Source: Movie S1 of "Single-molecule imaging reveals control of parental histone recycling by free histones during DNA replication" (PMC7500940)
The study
The authors assemble nucleosomes from recombinant Xenopus laevis histones, one of them fluorescently labelled, on biotinylated lambda phage DNA (48.5 kbp). They attach the DNA to the glass surface of a microfluidic chamber and use TIRF microscopy to follow the labelled histones, later during replication in Xenopus egg extracts.

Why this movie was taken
It is part of the basic description of the nucleosome templates, before any extract is added. It shows lambda DNA with a low density of nucleosomes, attached to the surface at one end only, in plain buffer. Yellow is Cy5 on histone H3 (H3-K36C-Cy5); the DNA itself is not shown in a separate colour. Single panel, no cells. The buffer is first still, then flow at 50 µl/min is started at 16 s. Real time, 4.8 frames per second, 35 s in total. Scale bar 2 µm.

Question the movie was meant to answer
How does the labelled histone signal on a singly tethered, low-density nucleosomal DNA molecule look without flow and with flow, and does it change?

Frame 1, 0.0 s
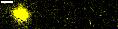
The system is a single chromatin fibre built from purified parts: a 48.5-kbp lambda DNA, about 16 µm long as bare B-form DNA, carrying sparse nucleosomes. In each nucleosome roughly 147 bp wrap a histone octamer, shortening the fibre by about 50 nm. Each octamer holds two H3 copies, so it can carry up to two Cy5 dyes, attached at position 36, near where the H3 tail leaves the core between the DNA gyres. The DNA is held to the surface by biotin at one end only, and with no extract there are no chaperones, remodellers or replication forks to move histones. The experiment asks how the H3 signal is distributed when the polymer is relaxed and when flow pulls on it, and whether histones stay bound.

In still buffer, the tethered DNA is now a relaxed random coil, because thermal motion favours crumpled conformations over an extended one. All the clear H3-Cy5 signal therefore sits in one patch about 2.5–3 µm across, far shorter than the DNA contour, with only background-like specks beyond it. The tether is probably within or near this patch. The nucleosomes overlap and the signal is saturated, so their number and order along the DNA cannot be read yet.

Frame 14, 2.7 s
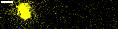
The chromatin fibre is jostling thermally about its tether. Collisions with water keep rearranging the slack DNA, and the bound nucleosomes ride along as passengers. The H3-Cy5 patch goes from broad to more compact within a second, then stretches obliquely and is now taller than wide, while its centre wanders over a range of about 1.1 µm and reverses direction rather than drifting away. Shapes differ between views about half a second apart, which fits the relaxation of lambda-sized DNA, known from other work to take tenths of a second or less.

Confinement to the same small region supports single-end attachment, with the tether somewhere within the patch's range. Some of the size change may be segments moving in and out of the thin TIRF layer, rather than true compaction. No labelled piece visibly separates from the coil, so histone loss is not evident, although saturation would hide the loss of a few H3 molecules.

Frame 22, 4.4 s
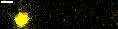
The coil is still relaxed and swinging on its single tether, and it now reaches a part of its range that it had not visited before. The H3-Cy5 patch first shifts by roughly half a micrometre and partly returns. It then moves the same way again, covering about 0.8 µm in the last 0.2 s and ending about 1.4 µm from where it was at 2.7 s.

Such a distance is still reasonable for Brownian motion: lambda DNA has a radius of gyration near 0.7 µm in other work, and a coil held by one end can swing its whole mass around that point. The reversal, and the lack of a tail of nucleosomes drawn out to one side, argue against steady flow or a slipping anchor.

The fibre also becomes more compact: between 3.0 and 4.0 s the patch loses about a third of its area, ending nearly round at roughly 2.3–2.8 µm. The faint haze over the field dims at the same time, so the coil has probably moved or refolded relative to the TIRF layer, or focus has shifted. The nucleosomes move together, with no labelled fragment visibly left behind, so the histones probably remain bound.

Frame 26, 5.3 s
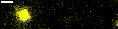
The chromatin coil is swinging back toward where it was at 2.7 s, as expected for a slack polymer held by one end. The H3-Cy5 patch moves about 0.85 µm over 0.9 s in small uneven steps, opposite to its last excursion. It elongates briefly at 4.6 s, then becomes more compact, about 2 µm across, probably because the coil rearranges or segments leave the TIRF layer.

A second H3-Cy5 signal now enters the far edge of the field and stays there, roughly 15 µm away. It is probably a neighbouring nucleosomal DNA, since a relaxed lambda molecule would not span that gap. A freely diffusing labelled particle is less likely, because it lingers for several views. It moves nearly opposite to the main coil, so the two fluctuate independently, which argues against flow or stage drift. It cannot have come from this coil by any visible path, and no H3 loss is evident.

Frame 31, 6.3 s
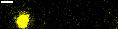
The slack chromatin coil is still fluctuating in still buffer, with no lasting change in its state. Over 1 s the H3-Cy5 patch ends about 0.9 µm from where it began, by an irregular path: little movement at first, a small step the opposite way, a jump of roughly 0.9 µm between 5.7 and 5.9 s, a near pause, then another turn. Flow would push the coil steadily one way, so thermal motion on a single tether remains the better explanation.

The coil also changes shape, with a small lobe on one side at 5.7 s and an oblique stretch at 6.1 s, before ending compact at about 2 by 2.5 µm. The lobe is probably a nucleosome-bearing segment briefly displaced from the coil and then folded back.

The distant H3 signal does not stay, as I wrote earlier: it reaches slightly inward, then withdraws and is almost gone by 5.9 s. A neighbouring coil swinging across the edge of the field fits, but a free particle is again possible. The main patch shows no visible H3 loss.

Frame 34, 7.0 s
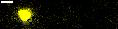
The chromatin coil is still relaxed and fluctuating on its single tether, with no sign of pulling by flow. The H3-Cy5 patch ends about 1.1 µm from its position at 6.3 s, but the steps are uneven and change direction: about 0.2 µm, then 0.5 µm mainly sideways, then 0.7 µm almost at right angles to that. Thermal motion would turn like this, whereas steady flow should displace and stretch the fibre along one axis.

The nucleosomes also rearrange within the coil. A bulge on one flank at 6.5 s is gone by 6.7 s, and the patch then becomes wedge-shaped while staying about 2 µm across. Slack DNA segments carrying nucleosomes probably shift outward and fold back within a few tenths of a second.

The distant H3 signal is no longer distinguishable from background, so its identity remains open. The main patch remains saturated and similar in size, with no visible loss of H3.

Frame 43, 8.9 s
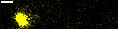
The chromatin coil is still slack and swinging about its tether, with thermal motion probably the only drive. Over 1.9 s the H3-Cy5 patch moves about 0.5 µm out and back by 7.6 s, then jumps about 0.8 µm sideways by 7.8 s, turns to a new position by 8.0 s, and moves back by about 0.9 µm by 8.2 s. It barely moves until 8.4 s, then goes out again by roughly 0.5 and 0.9 µm. Some swings lie near one oblique axis, but the jump at 7.8 s does not, so there is no preferred direction; the reversals argue against flow, and the single tether keeps the motion bounded.

The nucleosomes also redistribute within the coil. The patch is narrow and elongated at 8.0 s, rounded and more compact by 8.2–8.4 s, and oblique again at 8.9 s. Because it broadens again, the narrowing probably reflects changing conformation or height in the TIRF layer, not H3 loss.

A faint signal briefly reappears at the far edge at 8.4 s. This modestly favours a neighbouring tethered coil over a passing particle, though it is close to background.

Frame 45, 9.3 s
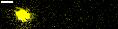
The chromatin coil is still relaxed and moving randomly about its tether, with no change in its state. The H3-Cy5 patch shifts about 0.5 µm in the first 0.2 s, then turns nearly at right angles and moves a similar distance, ending roughly 0.75 µm from where it was at 8.9 s. Such a sharp turn is expected of Brownian motion and gives no sign of a weak current.

The nucleosomes rearrange at the same pace: the patch goes from oblique to nearly round, about 2 µm across, then becomes oblique again with a small projection at one corner. The projection may be a nucleosome-bearing segment at the edge of the coil, but it appears in one view only and could be noise. The H3 signal stays in one saturated patch of similar size, so no histone loss is visible.

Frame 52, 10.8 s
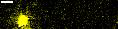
The chromatin coil is still slack and wandering about its single tether, with no sign of flow. The H3-Cy5 patch moves about 0.7 µm in two steps by 9.7 s, pauses, returns by roughly 0.4 µm at 10.3 s, then jumps about 0.6 µm in the last 0.2–0.3 s. Pauses and reversals fit thermal motion. The coil goes from oblique to round, widens slightly, lengthens at 10.5 s and ends compact, just under 2 µm across, so the nucleosomes keep rearranging together.

A second H3 signal shows at the nearest edge of the field at 9.5 and 10.5 s, and nearly meets the patch at 10.8 s. It could be a nucleosome-bearing loop of this DNA or, perhaps more likely, a neighbouring coil mostly outside the field; these frames cannot separate the two. It is not evidence of H3 release.

The far-edge signal also returns at 10.8 s, about 15 µm away, which again modestly favours a tethered neighbour there.

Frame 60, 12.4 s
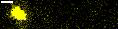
The chromatin coil is still slack and swinging about its single tether, now rearranging strongly as it goes. At 11.0 s the H3-Cy5 patch reaches the nearest edge of the field and merges with the separate signal seen there at 10.8 s. By 11.2 s the coil has moved off to one side, and a distinct signal remains at the same place on that edge, divided from the coil by a darker gap; it then fades. A signal that keeps its place while this coil moves away fits a neighbouring coil mostly outside the field better than a loop of this DNA, although a loop is not excluded.

The coil then stretches to about 3 µm along one diagonal at 11.6–11.8 s, and along roughly the opposite diagonal at 12.2 s. Flow would impose one lasting axis, so this reorientation fits thermal motion of flexible DNA. A final jump of about 0.9 µm in 0.2 s brings the net displacement to about 1.5 µm.

The nucleosomes of the coil move together and the patch is broad at the end, so no H3 loss is visible.

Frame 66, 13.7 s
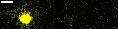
The chromatin coil is still slack on its single tether, pausing and then making a large swing in still buffer. The H3-Cy5 patch moves only about 0.1–0.3 µm between views until 13.1 s, including a small reversal. It then covers about 1.3 µm in three successive steps by 13.7 s. Three steps in roughly one direction could look like the onset of flow, but the patch becomes rounder instead of drawing out, and swings this large have occurred before, so thermal motion remains the better reading.

The nucleosomes rearrange as the coil moves: it is elongated in changing directions until 13.3 s, then compact, about 2 µm across. That size has recurred throughout, so it probably reflects folding or segments leaving the TIRF layer, not H3 loss.

Faint signal at the nearest edge returns at 12.7 and 13.5 s, apart from the coil and at nearly the same place as before. This again favours a neighbouring coil that swings in and out of the field, although the signal is faint.

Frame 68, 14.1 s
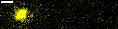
The chromatin coil is still slack on its single tether, and it again makes a brief pause followed by a quick swing. The H3-Cy5 patch shifts only about 0.2 µm by 13.9 s, then roughly 0.8 µm in the next 0.2 s, a net move of about 1 µm. This is within the range of its earlier thermal swings.

The nucleosomes also rearrange as the DNA refolds. The patch goes from round to elongated along one diagonal at 13.9 s, then along roughly the opposite diagonal at 14.1 s. A flow would keep one axis, so this reorientation again points to Brownian motion of flexible DNA. The patch stays about 2 µm across and saturated, so no H3 loss is visible.

Faint signal lingers at the nearest edge while the coil moves away from it. This slightly favours a neighbour over a loop of this DNA, but it is close to background.

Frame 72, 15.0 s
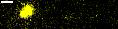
The chromatin coil is still slack on its single tether, about a second before flow is due, and thermal motion still explains its movement. The H3-Cy5 patch shifts only about 0.2 µm by 14.3 s, moves roughly 0.5 µm in each of the next two steps, then turns nearly at right angles and goes about 0.6 µm by 15.0 s. The net displacement is about 1.1 µm. Flow would not be expected to turn the fibre sideways like this.

The nucleosomes rearrange with the DNA: the patch is nearly round at 14.5 s, then oblique and about 2.5 µm long at 14.8 and 15.0 s. It keeps that axis for two views, but no nucleosomes are drawn out beyond the coil, so this is probably another brief conformation rather than the start of stretching.

The patch remains broad and saturated, with no visible H3 loss. The edge signals are too close to background to add to their identification.

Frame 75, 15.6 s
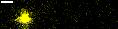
The chromatin coil is still slack on its single tether just before flow is due, and it refolds quickly as it swings. The H3-Cy5 patch moves about 0.6 µm by 15.2 s, nearly pauses, then covers a similar distance by 15.6 s on a slightly different heading, a net shift of about 1.1 µm. This is within its earlier thermal range, and the uneven steps without sustained stretching give no sign that flow has reached the DNA.

The nucleosomes rearrange at each step: the patch is tall and tapered at 15.2 s, broad at 15.4 s, then smaller and roughly triangular at 15.6 s. Dim signal remains on the side it has just left. This could be nucleosome-bearing segments lagging behind or rising out of the TIRF layer, but a compression remnant of the previous view is as likely. The smaller patch alone is therefore not evidence of H3 loss, since similar shrinkage has reversed before.

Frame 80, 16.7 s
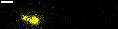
The chromatin fibre is probably beginning to yield to flow: hydrodynamic drag on the slack DNA now competes with the thermal motion that kept it coiled. Until 16.0 s the coil stays compact, about 2 µm across. From 16.2 s the H3-Cy5 patch narrows to about 1.5 µm, lengthens to about 3 µm and turns from oblique toward the long axis of the field. Its rear edge first moves downstream by about a micrometre, then holds still from 16.2 s while the leading edge goes on advancing by about 1 µm. The held edge lies close to the average position of the resting coil, which is where a tether should be.

The nucleosomes now form two lobes about 1.5 µm apart, with the larger one leading by 16.7 s. In a tethered polymer under flow, tension is highest near the anchor, so the larger lobe may be the still-coiled free portion. Thermal stretches reached this length before, but the coil was never this narrow, with length now over twice width against at most about 1.4 times, and its centre was never this far downstream, so early flow is the better reading.

The patch and the faint haze over the whole field dim together, so the dimming alone is not H3 loss. Both lobes keep H3, with no visible release.

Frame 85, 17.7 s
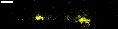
Flow now clearly takes hold of the chromatin, as drag on the nucleosomal DNA pulls it out of its coil against the single tether. The extension comes in two attempts. The two-lobed stretch lasts until 17.1 s, with the centre of the H3-Cy5 signal up to about 1 µm beyond its still-buffer range, then recoils by about 0.8 µm into one patch roughly 2.3 µm long at 17.3 s. Flow near the surface is slow and was probably still building up, so elasticity and thermal motion could briefly win.

By 17.5 s the H3 signal spans about 6 µm, and by 17.7 s about 9 µm. In the last 0.2 s the leading cluster advances about 4 µm while the trailing one moves only about 0.6 µm. Unequal movement means stretching, not drift of a detached molecule. The trailing nucleosomes are probably nearer the anchor, which should lie upstream, where the resting coil was.

About 5 µm of nearly dark DNA, inferred because DNA is unlabelled, separates the clusters, with only faint signal in it. The larger leading cluster is probably the still-coiled free portion. The dimmer, smaller patches fit nucleosomes spreading apart and motion blur; H3 loss cannot be judged yet.

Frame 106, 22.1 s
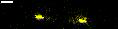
The chromatin fibre has reached a fluctuating extended state, in which drag, the elasticity of the DNA and thermal motion roughly balance. It gains no lasting length after 17.7 s: the two H3-Cy5 clusters stay about 5.5–7.5 µm apart. The leading cluster falls back by 18.6 s, advances until 19.8 s, retreats through 21.5 s and is far downstream again at 22.1 s, ranging over about 2 µm.

The trailing cluster shifts in the same sense by only about 0.5 µm. This links both to one elastic DNA, with the anchor probably upstream. A tethered polymer has least tension at its free end, so that end should recoil and fluctuate most.

Faint signal beside the trailing cluster, clearest at 18.6 and 20.7 s, probably marks sparse nucleosomes on the intervening DNA. The leading cluster is large and saturated again when it retracts, so its dimming at 17.7 s was not lasting H3 loss. No labelled cluster visibly washes away, although loss of a few histones would be hidden.

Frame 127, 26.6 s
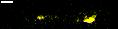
The chromatin fibre stays extended on its single tether under flow, and it now settles at a greater length. Until 24.2 s the H3-Cy5 clusters stay about 5.7–7.3 µm apart, as before, with the leading one falling back at 23.0–23.6 s and again at 24.0 s. From 24.5 s it sits further downstream: it retreats once, at 25.7 s, and is furthest at 25.9 s, with a separation of about 8.5 µm and an average near 7.8 µm. The trailing cluster stays within a few tenths of a micrometre. Slack is probably being drawn out of the coiled free portion, or the flow is still rising; the frames do not separate these. The nearly fixed trailing cluster supports its position closer to the anchor, where tension is higher and lateral motion smaller.

The trailing cluster dims from 23.0 s to under half its earlier signal by 24.7 s, almost vanishes at 25.9 s, and partly recovers by 26.6 s. The recovery shows that much of this is reversible, as changing height in the TIRF layer or blur would be; some bleaching or loss of a few H3 could be added to it. Faint spots 1–2.5 µm downstream fit sparse nucleosomes on intervening DNA. The leading cluster remains large and saturated, and no labelled piece visibly washes away.

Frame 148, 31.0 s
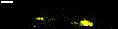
The chromatin fibre stays extended under flow at its new, greater length, and its free portion still fluctuates strongly while the part nearer the anchor is held more firmly. The H3-Cy5 clusters are 7.4–9.3 µm apart, about 8.1 µm on average, so the lengthening seen from 24.5 s persists and is not a single fluctuation. The leading cluster is furthest downstream at 30.2 s, where it is drawn out into an arc, then recoils by about 1.5 µm into a compact patch within 0.2 s. It also swings sideways by about 1.3 µm, and the trailing cluster follows by roughly 0.6 µm, as expected along one tethered polymer.

Faint spots recur downstream of the trailing cluster and just upstream of the leading one. At 31.0 s they lie roughly on the line joining the clusters, which supports sparse nucleosomes on the intervening DNA.

The trailing cluster is weak at 28.7–29.5 s and stronger at 31.0 s, though still only about 60% of its signal before 23 s. Height in the TIRF layer or blur explains the fluctuation, but some bleaching or loss of a few H3 cannot be excluded. The leading cluster spreads and gathers again with no lasting fall, so no large H3 loss is visible.

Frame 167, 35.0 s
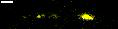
The chromatin fibre stays extended on its tether to the end of the movie, with its free portion still stretching and recoiling under flow. The leading H3-Cy5 cluster swings back sideways, moves about 1.4 µm downstream by 32.9 s, falls back about 1 µm by 33.3 s, is furthest downstream at 34.2 s and recoils by about 1.7 µm by 34.8 s. The cluster separation averages about 8.3 µm, peaks at 9.2 µm, near its earlier maximum, and ends near 8 µm. The trailing cluster moves about 0.5 µm or less.

Faint signal recurs between the clusters, clearest about 2.5 µm downstream of the trailing one, and also about 2.4 µm upstream, on nearly the same line. The upstream signal probably marks nucleosomes close to the anchor, because it keeps its place within about half a micrometre of the resting coil's average position.

The leading cluster splits into two lobes at 31.4 and 34.4 s and rejoins, which fits partial uncoiling. The trailing cluster brightens at 32.3–33.1 s to nearly its level before 23 s, then dims again by 34.4 s, so its dimming is largely reversible and cannot be mainly bleaching or H3 loss. Flow has redistributed H3 from one patch into several along the DNA; no labelled piece visibly washes away, although small losses would be hidden.

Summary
The system is one lambda DNA molecule, held by biotin at one end, that carries sparse nucleosomes with Cy5-labelled H3. Without extract, only thermal motion, flow and DNA elasticity act on it. From 0 to about 16 s the DNA is a slack coil. Its nucleosomes overlap in one patch about 2–3 µm across, whose centre wanders within about 2 µm (standard deviation about 0.4 µm along each axis), reverses and changes shape within tenths of a second.

Flow starts at 16 s. From 16.4 to 17.1 s the patch becomes narrower, more elongated and further downstream than at any time in still buffer, so this is probably the first response to flow. It recoils at 17.3 s, then drag stretches the signal to about 9 µm by 17.7 s. The fibre then stays extended and fluctuating. A large leading cluster recoils and advances by 1–2 µm, while a smaller trailing cluster, probably nearer the anchor, moves much less. Their separation averages about 6.4 µm until 24.2 s and about 8.1 µm afterwards, with peaks above 9 µm. Faint signals upstream and between them fit further nucleosomes along the DNA.

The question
Without flow, the H3 signal is one compact, restless patch (0.0, 7.0 and 13.7 s). With flow, it separates into a line of unequal patches along the stretched DNA (17.7 to 35.0 s). Its distribution therefore changes strongly, and the simplest cause is a change in DNA conformation, with histones staying bound. No labelled piece visibly washes away, and the dimmed trailing cluster returns to nearly its early brightness at 33.1 s. In the companion movie of a densely chromatinized, doubly tethered molecule, the same flow neither moves nor stretches the spot, so the change here depends on slack, free-ended DNA and not on flow alone.

The movie answers clearly how the signal looks in each state, but only partly whether the amount of H3 changes. The patch and the field-wide haze dim together as flow starts, and saturation, bleaching and the thin TIRF layer would hide small losses. The companion spot loses about a third of its measured signal over 40 s without any step when flow starts, as bleaching would do. Flow is not stopped to test whether the coil re-forms.

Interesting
1. The leading cluster stays large after 17 s of flow. It may be the low-tension, coiled free end, or nucleosomes crowded or stuck together there. I favour the coil, moderately, because it repeatedly splits and rejoins (31.4 and 34.4 s). Large extension fluctuations of tethered DNA in shear flow are known from other work (PMC6473708). Faster flow, or labelling the DNA and its free end, would separate these.

2. The fibre lengthens by about 1.7 µm around 24–25 s and keeps that length, much longer than a thermal fluctuation would last. Slack drawn out of the free coil or a rise in flow are the likely causes. Unwrapping is unlikely: even at about 50 nm per nucleosome it would need more than 30, and in optical-tweezers work the outer turn opens at 3–6 pN and the inner turn at 8–40 pN (PMC9388122). I am confident of the lengthening, less of its cause. Flow steps and comparison with bare DNA would test it.

3. The trailing cluster dims from 23 s, and returns to nearly full brightness only at 32.3–33.1 s before dimming again. Height changes in the TIRF layer or blur probably cause most of this. Faint signal about 2.4 µm upstream of it keeps its place near the resting coil's average position, and may be nucleosomes beside the anchor; I am moderately sure of both. Unsaturated imaging, bleaching-step counts and a marked anchor would test them.

